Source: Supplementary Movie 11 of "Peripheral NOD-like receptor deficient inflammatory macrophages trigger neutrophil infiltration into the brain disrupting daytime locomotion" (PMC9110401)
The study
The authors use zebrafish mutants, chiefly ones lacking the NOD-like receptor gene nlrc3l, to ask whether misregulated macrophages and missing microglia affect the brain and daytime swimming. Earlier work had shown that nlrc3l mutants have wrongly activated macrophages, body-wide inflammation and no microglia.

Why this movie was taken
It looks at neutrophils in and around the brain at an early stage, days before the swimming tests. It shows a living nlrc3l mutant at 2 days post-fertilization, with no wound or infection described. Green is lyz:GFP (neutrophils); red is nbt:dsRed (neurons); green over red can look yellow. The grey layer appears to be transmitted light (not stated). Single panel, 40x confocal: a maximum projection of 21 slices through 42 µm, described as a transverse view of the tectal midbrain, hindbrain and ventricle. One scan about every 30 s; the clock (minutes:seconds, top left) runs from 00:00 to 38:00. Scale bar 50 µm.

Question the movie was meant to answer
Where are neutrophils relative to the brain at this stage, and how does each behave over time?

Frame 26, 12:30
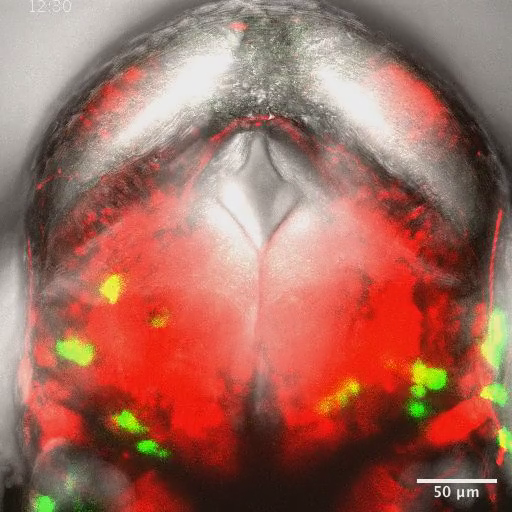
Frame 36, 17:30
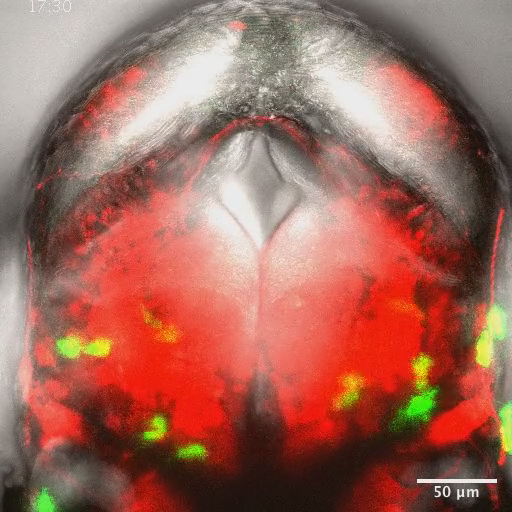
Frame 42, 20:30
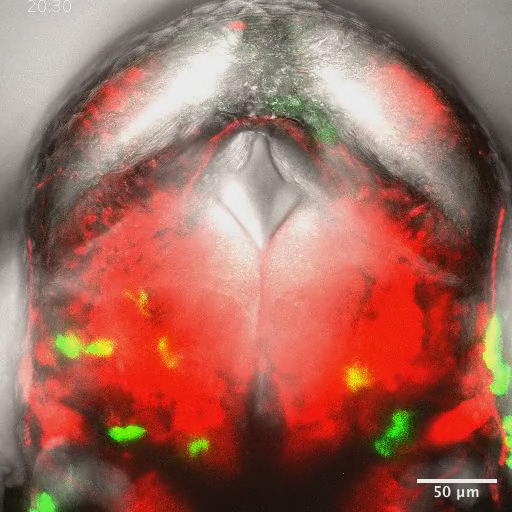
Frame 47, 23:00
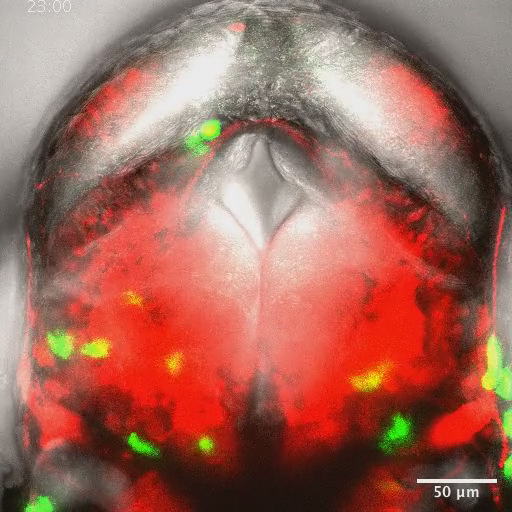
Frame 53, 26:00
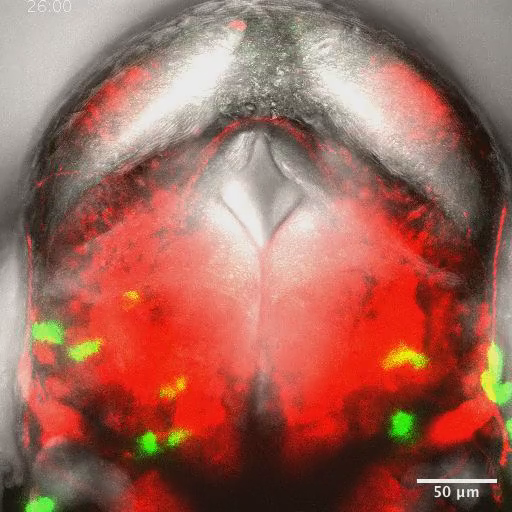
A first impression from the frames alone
One compact, nearly stationary lyz:GFP cell becomes two lasting cells, with no arrival seen. Seen: a single bright, compact cell stays within about a cell length for the first 12 min. It elongates by frame 28, is dumbbell-shaped by frame 31, and remains two touching bodies of similar size through about frame 46. By frame 53 the bodies are separate, and both persist to frame 76 as distinct cells. No bright neighbour crawls in; the nearest dorsal neutrophil can be followed going ventromedially instead. Inference: either two cells were stacked in depth, a cell arrived from outside the 42 µm, or a rounded cell divided. Division would matter because it would be local expansion of lyz-positive cells beside the brain of an inflamed mutant, and it would suggest an immature myeloid cell rather than a mature neutrophil. Against division, the earlier lobed outline at frame 15 could already be two overlapping cells, and the summed area of the two bodies seems at least as large as the original.

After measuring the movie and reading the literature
One bright neutrophil resolves into two touching cells
In one flattened movie of one inflamed 2-day zebrafish embryo, a nearly still bright neutrophil blob beside the hindbrain becomes two lasting cells; two overlapping cells moving apart is the likeliest reason, but a cell division or a hidden arrival cannot be ruled out.

What cannot be tested comes first. Whether this cell divided needs z-slices or a nuclear marker, and the file has neither. My substitute, summed outline area, failed its controls.

What is seen is one event in one embryo. A compact, nearly still lyz:GFP blob at the left hindbrain margin, 716-742 px in frames 1-8, becomes a dumbbell at frame 31 and two separate cells at frame 49, which last to the end. No bright neighbour crawls in; the dorsal cell passes towards the midline. The change begins at frame 9, earlier than first reported: the blob lengthens at almost constant width. Drift is too small to cause it.

The manner of separation leans towards two cells that were already there. The left end moves out first, about 14 px over ten minutes; the right end then moves 18 px in two minutes. The neck narrows, thickens and narrows again, with ratios of 0.68, 0.91 and 0.35 at frames 33, 37 and 49. A dividing cell would usually stretch more evenly and pinch steadily (established knowledge; no division was available to measure). The one well-followed known pair also hid within a single outline for frames 15-22, then parted. That overlap was less complete than the focal one would need to be.

Area does not decide it. The two cells together cover 1.57-1.77 times the first blob, more than the 1.26 expected for dividing spheres. But 7 of 11 other tracks vary by 1.28 or more, 2 of 11 by at least 1.60, and the known pair's summed area grew with no division. Clipped green prevents comparing GFP content.

Division therefore stays open: a rounded still body, a dumbbell and two similar cells with pointed facing ends are what it could look like. Hidden arrival also stays open, since passing objects appear close by at frames 15, 35 and 57. The frame 15 lobe is weak evidence for anything, being in the frame with the largest image change.

None of the 3 other movies opened shows the event, but two are too coarse and none is a 2 dpf sibling.

The paper does not discuss the pair. Figure 7d shows it unmarked, already as two; Supplementary Figures 10 and 11 do not show it. The nearest opened paper, PMC8214733, reports EdU uptake by mpx:GFP cells by 24 hpf, not a filmed division.

I put two overlapping cells at 52%, division 27%, hidden arrival 18%, other 3%. The raw stack for frames 1-30 would decide.

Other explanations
1. Division, about 27%. For: rounded, nearly still body, elongation, dumbbell, two similar cells with pointed facing ends, no arrival seen; area cannot exclude it; primitive mpx:GFP cells take up EdU before 24 hpf. Against: ends move in turn, elongation takes about 11 min (04:00 to 15:00), neck widens again. No nuclear marker.
2. A second cell arrives from outside the 42 µm or from a vessel, hidden by the blob, about 18%. For: single-frame passing objects lie within about 35 px at frames 15, 35 and 57; area rises in steps. Against: no entry seen; area is back near its earlier value at frame 16; growth starts at frame 9.
3. Fragmentation, drift, or a frame or display fault, about 3%. Against: both bodies last, are cell-sized and move independently; drift is small.

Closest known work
Nearest opened: PMC8214733 (passages). mpx:GFP cells take up EdU between 20 somites and 24 hpf in zebrafish. Same: primitive neutrophil-lineage cells can cycle. Differs: fixed embryos, on the yolk, a day earlier. What would be new is a filmed division beside the hindbrain at 2 dpf, and that is not established here.
PMC9110401 (source, opened by keyword): same movie; lingering and circulating neutrophils, not this pair.
PMC10427629 (opened by keyword): neutrophil origins; the passages found report no division in tissue.
Abstracts or openings only: PMC6020294, PMC5105072 (infection-driven neutrophil production), PMC8298094 (neutrophil clustering at damage).
Searches for filmed neutrophil division in zebrafish tissue gave no direct match.

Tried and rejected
- Summed outline area as evidence against division: used at first, then demoted after the single-cell and known-pair controls.
- GFP conservation: rejected, green is clipped and a maximum projection does not sum depth.
- Red or yellow tint as a depth cue: rejected, it follows the tissue at that position.
- Frame 15 lobe as a second cell: rejected, one frame only and the frame with the largest whole-image change.
- Two-outline fit as proof: rejected as too flexible.
- Split/merge counts as an overlap rate: not used; the script counts fragments, contacts and passing cells.
- Drift as the cause: tested and rejected.
- First attempt to track the dorsal and right-hand cells as area controls failed; replaced by automatic links.

